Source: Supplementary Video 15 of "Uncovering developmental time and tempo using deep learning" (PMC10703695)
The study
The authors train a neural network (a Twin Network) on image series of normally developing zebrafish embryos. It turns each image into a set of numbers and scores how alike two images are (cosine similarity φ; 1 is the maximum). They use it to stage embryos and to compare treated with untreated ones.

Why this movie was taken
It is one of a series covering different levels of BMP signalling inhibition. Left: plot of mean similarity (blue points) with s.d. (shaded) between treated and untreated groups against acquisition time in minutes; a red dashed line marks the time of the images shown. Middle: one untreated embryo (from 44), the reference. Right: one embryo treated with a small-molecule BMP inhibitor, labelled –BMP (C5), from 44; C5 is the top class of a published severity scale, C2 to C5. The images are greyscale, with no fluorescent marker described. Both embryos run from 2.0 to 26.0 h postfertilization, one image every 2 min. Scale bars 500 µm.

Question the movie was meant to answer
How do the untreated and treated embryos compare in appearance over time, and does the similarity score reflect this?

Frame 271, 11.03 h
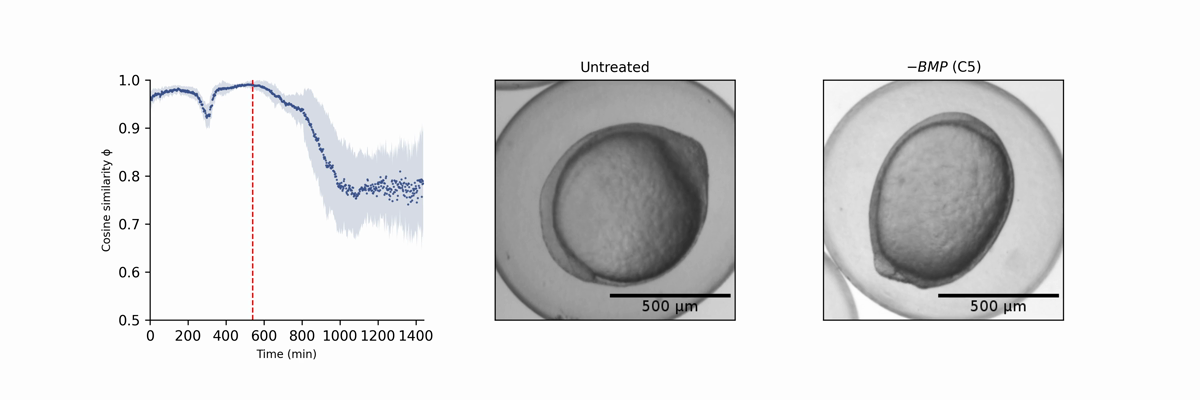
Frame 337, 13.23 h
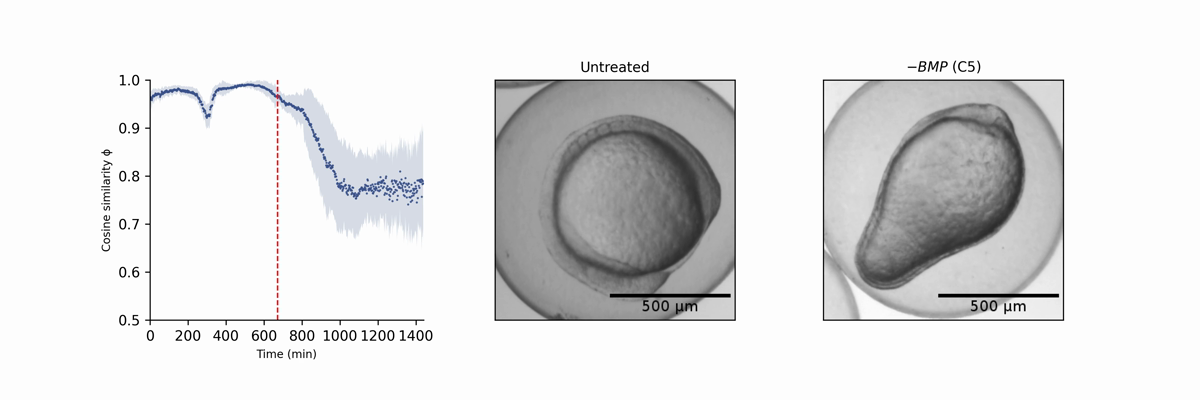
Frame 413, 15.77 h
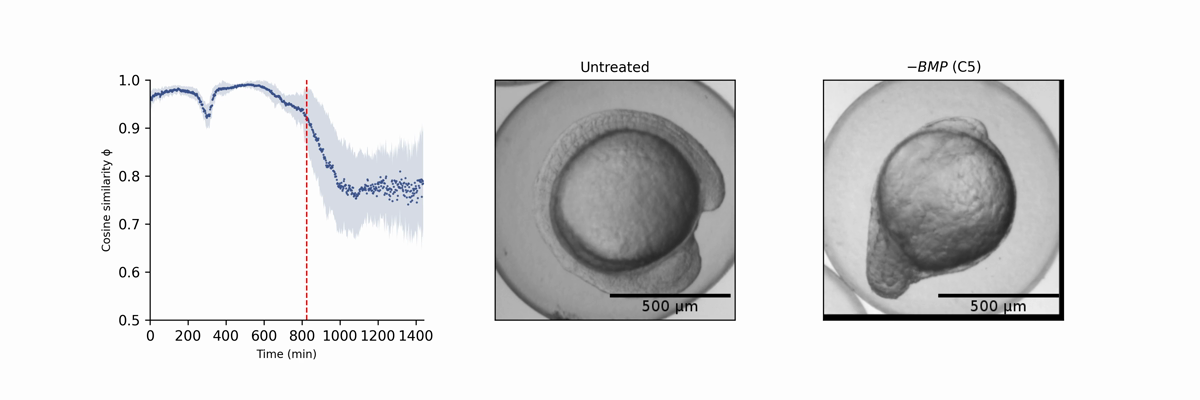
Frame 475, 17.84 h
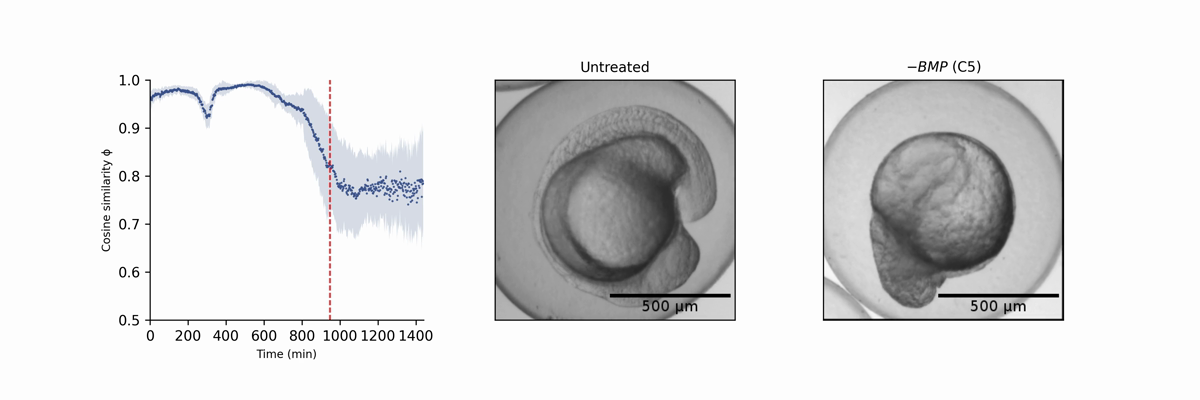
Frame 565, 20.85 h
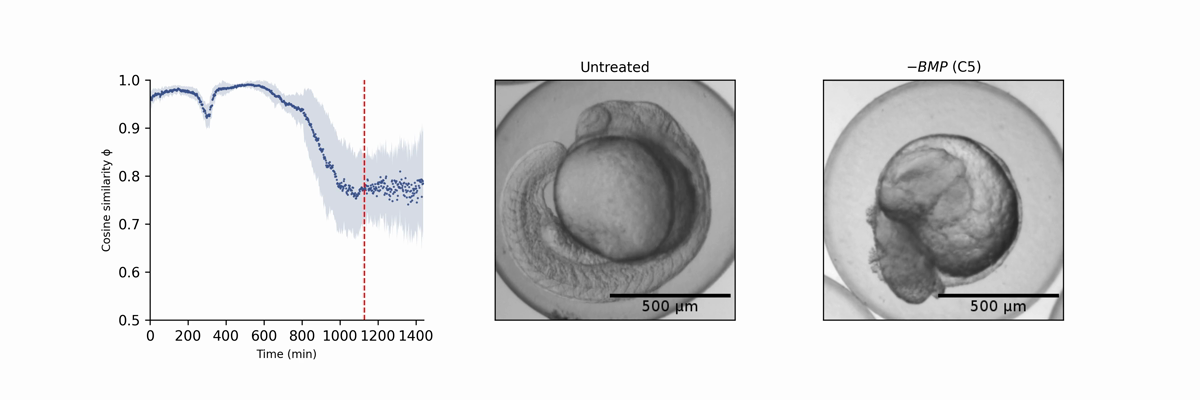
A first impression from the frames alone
The group score falls in two steps, and the s.d. widens abruptly as the second step begins. The mean drops from about 12 h and eases into a shoulder near 0.94 at about 14 to 15 h. It then falls steeply from about 15.3 h, and the narrow s.d. band opens sharply at nearly the same time. In the shown treated embryo the pear persists through 13.63 h, is changing by 14.33 h, and has become a round yolk with a stump by 15.70 h. The second step may therefore mark a distinct event, such as yolk withdrawal, that happens to different extents or at different times across the cohort. In other work severely dorsalized embryos often burst during somite stages, so a burst subgroup could also split the cohort, although this embryo stays intact. A gradual, uniform dorsalization would not obviously predict a sudden rise in spread.

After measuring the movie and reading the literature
Score spread jumps at known age of bursting
In zebrafish embryos with strongly blocked BMP signalling, the group's likeness to normal embryos falls in two steps and its spread nearly doubles within about ten minutes at 15.5 hours, which fits the first few embryos bursting as such embryos are known to do, although no burst was seen in this group's movie.

The test that would decide this, the 44 individual C5 trajectories, cannot be run from the movie. The one C5 embryo shown does not burst (0 of 1). What follows is therefore seen for the curve and inferred for its cause.

Embryos without BMP signalling turn most of their tissue into dorsal fates, stretch into a pear and, according to earlier work, come under pressure and burst in mid-somite stages. The curve is as the first reader described. The mean declines from about 600 min, slows at 720-790 min, and from 803-808 min falls about four times faster. The spread creeps to 0.03 and then nearly doubles, to 0.056, between 803 and 813 min, about ten times the normal fluctuation; the rise persists.

An abrupt, persistent rise appears in all three severe groups opened (C5, high-dose inhibition, swr mutants) and in none of the other three (C4, C3, Wnt inhibition). The weak first fall is seen in all groups, so it may partly reflect stage or the shared reference. Since each treated embryo is scored by its median likeness to the reference embryos, the spread should lie mainly among treated embryos.

Yolk rounding fits the jump poorly. The C5 embryo rounds during the shoulder, and the C4 and C3 embryos round with no jump in their groups. Against this, the swr embryo rounds near its group's jump. These are single embryos judged by eye.

Bursting fits better. A large rise in spread with little change in mean is what about one embryo of 44 dropping by 0.35 would give, two to three by 824 min; the ranges are wide. So a few embryos suffice, and a split cohort is not shown. The high-dose embryo in Video 7 visibly bursts within minutes, and Fig. 4a shows another. Three results go against it: that burst comes about 170 min after its group's jump, the shown swr embryo does not burst, and the swr jump is about an hour later than the published lysis age. A failed crop of one embryo could also imitate the first rise; a brief bump at 655-660 min shows that transient outliers occur. I put bursting at 0.65.

The biology is known. An earlier paper reports lysis of swr embryos at about 16 hpf from pressure on the yolk, and EmbryoNet, source of the images, says BMP-inhibited embryos frequently disintegrate. The source paper plots this curve in Extended Data Fig. 6b without comment on the jump in the passages read. What is left as new is only that score spread may mark the onset of bursting, which is untested.

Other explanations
Yolk rounding at different times (the first reader's lead idea; about 0.1 for the jump). For: right age; the shown swr embryo rounds at about 840-900 min, near the start of its group's later jump. Against: the shown C5 embryo rounds before the steep fall, and the C4 and C3 embryos round by frames 405-413 and 389 with no group jump. One embryo per group, timed by eye.
Segmentation, crop or tracking failure in one or two embryos (about 0.15). For: the first jump needs only about one embryo; crops jitter with black borders; the transient 655-660 min bump could be such a failure. Against: the jump persists and grows, and occurs in the three severe groups only. Could not be tested.
Continuous spread of severity (about 0.07). Explains slow widening in C4 and C3, but not a doubling in 10 min.
Reference-side change (about 0.03 for the jump). For: detrended means of C5, C4, swr and -BMP correlate, r 0.63-0.81, so the first step and the late wiggles may be partly shared. Against: same described reference, yet the jump differs in time or is absent.

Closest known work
Nearest: PMC2629815 (opened by keyword): swr/bmp2b mutants are severely dorsalised and lyse at 13-14 somites, about 16 hpf, from pressure on the yolk. Same event and nearly the same age; differs in being a mutant, with no group score.
PMC10250202, EmbryoNet (opened by keyword): BMP-inhibited embryos frequently disintegrate, switching from -BMP to Dead; the drug images in the source paper come from it. Differs in using a classifier, not a similarity spread.
PMC3814294 (opened by keyword): about 50% of ints6 mutants lyse before 24 hpf, and their class 5 embryos typically do not survive to 24 hpf. Different gene, some lysis earlier.
PMC10703695, source (opened): plots the curve without comment on the jump in passages read.
Left as new: only that the spread of a similarity score may mark the onset of bursting.

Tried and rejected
Automatic outlining of treated embryos failed, so rounding was timed by eye. Frame-difference burst detection finds the Video 7 burst (0.17-0.19 against a median of 0.021), but crop jitter gives peaks of 0.10-0.185 in the other movies, so it cannot exclude bursts there; by eye none seen in the C5, swr or C3 frames viewed, while C4 was viewed only to frame 475. Counts of burst embryos at later times rejected: the same model also gives numbers for C3 and Wnt, which show no jump. The one-embryo estimate is baseline-dependent (0.3 to 1.2 embryos, median). Literature searches 23, 31, 32 and 36 gave no paper on score spread.

